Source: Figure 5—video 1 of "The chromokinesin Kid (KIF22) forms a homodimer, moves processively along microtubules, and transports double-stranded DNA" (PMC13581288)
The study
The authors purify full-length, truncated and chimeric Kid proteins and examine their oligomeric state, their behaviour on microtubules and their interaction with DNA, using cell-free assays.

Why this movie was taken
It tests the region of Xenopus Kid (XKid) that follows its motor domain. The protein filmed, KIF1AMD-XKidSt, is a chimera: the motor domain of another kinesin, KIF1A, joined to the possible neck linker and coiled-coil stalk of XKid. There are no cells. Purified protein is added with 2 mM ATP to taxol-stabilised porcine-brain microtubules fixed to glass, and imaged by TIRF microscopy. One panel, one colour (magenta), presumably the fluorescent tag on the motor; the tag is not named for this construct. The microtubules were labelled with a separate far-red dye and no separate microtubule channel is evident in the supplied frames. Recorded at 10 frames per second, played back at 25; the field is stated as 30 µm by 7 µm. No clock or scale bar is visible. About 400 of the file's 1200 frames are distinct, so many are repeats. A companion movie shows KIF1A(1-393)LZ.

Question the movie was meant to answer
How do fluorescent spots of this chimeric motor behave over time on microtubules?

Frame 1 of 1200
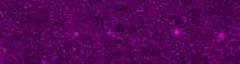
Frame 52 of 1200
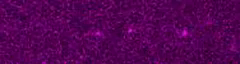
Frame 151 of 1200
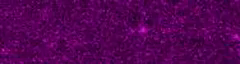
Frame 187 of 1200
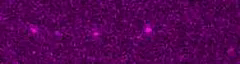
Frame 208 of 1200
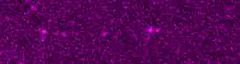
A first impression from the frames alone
One motor switches from normal walking to a slow forward creep that lasts over 15 s. Seen: this motor covers about 1.8 µm in the first 34 file frames (about 0.65 µm/s on the notes' timing), slows over frames 35-69, then creeps at about 0.1-0.2 µm/s until about frame 271. It passes through contact and separation without clearly recovering, while other motors cross the same stretch at 0.6-0.9 µm/s. This refines the summary, which puts the slowness in the molecule: the same molecule first walked normally, so it changed state while bound. Inference: one head may have become impaired (photodamage, or a nucleotide-locked or partly unfolded head) while the other kept it moving, or the stalk may have partly opened so that KIF1A's lysine-rich loop tethers a poorly coordinated motor. Entry into a hindered protofilament is another option. Such a long-lived creeping state differs from a stop-and-go pause and might reveal weak pairing by XKid's stalk.

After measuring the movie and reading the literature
One walking motor drops to a lasting crawl
In one film, one of seven kinesin particles followed long enough to judge slowed over about six seconds to roughly a quarter of its walking speed and crept on for about 20 seconds until it was lost; why it slowed was not tested.

The cause of this slowdown could not be tested; the slowdown itself is real, in one particle of seven. A motor made of KIF1A heads on the Xenopus Kid stalk normally walks at about 0.67 µm/s. One particle starts that way and becomes a crawler. The kymograph shows one unbroken line from frame 1 to 271. Its speed falls from 0.55 µm/s through 0.37 to about 0.15, with a break near frame 54 or two at 24 and 60. The control sets the clock: at 0.1 s per frame a KIF1A runner moves at 1.2-1.5 µm/s, as Table 1 says. The crawl thus lasts about 20 s, though unevenly.

Applied to every track long enough, the same test finds a lasting drop to 0.27 of the earlier speed only here; the other six particles stay at or above 0.54. None of them falls below 0.39 µm/s over ten seconds. Pauses of 1.5-3.5 s are common but end in recovery. Replacement by a newcomer is unlikely: brightness is continuous, adds during contact with a dimmer motor, and separates again into bright and dim.

Brightness does not step down at the switch (188, 215, 210), so no labelled subunit was lost. The creep is quieter than 29 of 30 equal-length windows of the other particles. Slower stepping alone would lower the noise and pauses raise it in the walkers, so this only argues against loose, diffusive tethering. My best guess, at about 45%, is a damaged or trapped head. Oxidised KIF1A includes slow walkers and stuck motors (PMC13196361), but scavengers were present and damage was not measured.

Several measurements cut the other way. Slowing was gradual. The rear motor also slowed, close by, at frames 100-140. A protofilament change would be too small to see. The final dimming coincides with the loss of two other particles.

The idea that this reveals weak pairing by Kid's stalk is untested. The control movie shows no walking-to-crawling switch (0 of 1 movie), but one particle at about 0.35 µm/s for 7 s that may switch or be overtaken.

The paper gives mean speed and notes diffusion-like fluctuations. The text read does not describe a lasting mid-run slowdown, but the Figure 5 image could not be opened. In-run inactive states are inferred for kinesin-1. What is left as new is one particle caught changing gear.

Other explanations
1) Track effect on one protofilament (defect or invisible obstacle), ~28%. For: the rear motor also slowed nearby and pauses are common. Against: the creep covers ~3 µm and other motors cross it normally. A protofilament change (<25 nm) is below resolution, so not excluded. 
2) A dark or dead second motor picked up as a brake, ~13%. For: would keep brightness. Against: no direct evidence; untestable here. 
3) Stalk partly opened, K-loop-tethered poorly coordinated motor, ~10%. For: the chimera is mainly monomeric in mass photometry and the legend reports diffusion-like fluctuations. Against: brightness kept; creep quieter than 29 of 30 walking windows. A specific role for the XKid stalk is untested: the control has one slow mover, but it is ambiguous. 
4) Identity swap, ~3%. Against: no gap or brightness step at frames 50-70; bright/dim values restored after the contact. 
5) Drift or timing artefact, ~1%. Against: fixed spots move less than a pixel and others are fast at the same time.

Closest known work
PMC13196361 (opened, passages), nearest: peroxide-treated KIF1A includes slowed processive motors and motors statically stuck. Same: KIF1A heads that are slow but processive. Differs: population result after pretreatment; no mid-run switch in the passages read. 
PMC6139881 (opened, passages): theory on Telley et al. data inferring that kinesin-1 sometimes lapses into an inactive state, giving periods of no or slow motion. Same: in-run state change. Differs: kinesin-1, mean ~0.12 s, reversible. 
PMC9871336 (opened, passages): KIF1A pausing increases at low ionic strength; cites Lessard 2019, not opened. Differs: pauses, not a sustained creep. 
PMC4453223 (opened, passages): longer neck linkers slow kinesin-1 on average. Differs: no switch. 
PMC7948976 (abstract only): KIF3AC moves at 186 nm/s, KIF3CC at 7.5 nm/s; precedent for unequal heads. 
LEFT AS NEW: one KIF1A-headed particle seen passing from walking to a ~20 s crawl without losing brightness.

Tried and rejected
First Gaussian tracking had wrong lateral starts and pinned fits; discarded and redone. Repeated frames rejected. Loss of a labelled subunit at the switch: not seen. Added diffusion during the creep: not seen. Lateral jump to another microtubule: none resolved at x=114-132, first bin unclear. Search for further switchers: none among six other testable particles. Search for Lessard 2019 failed. Figure 5 image unavailable.

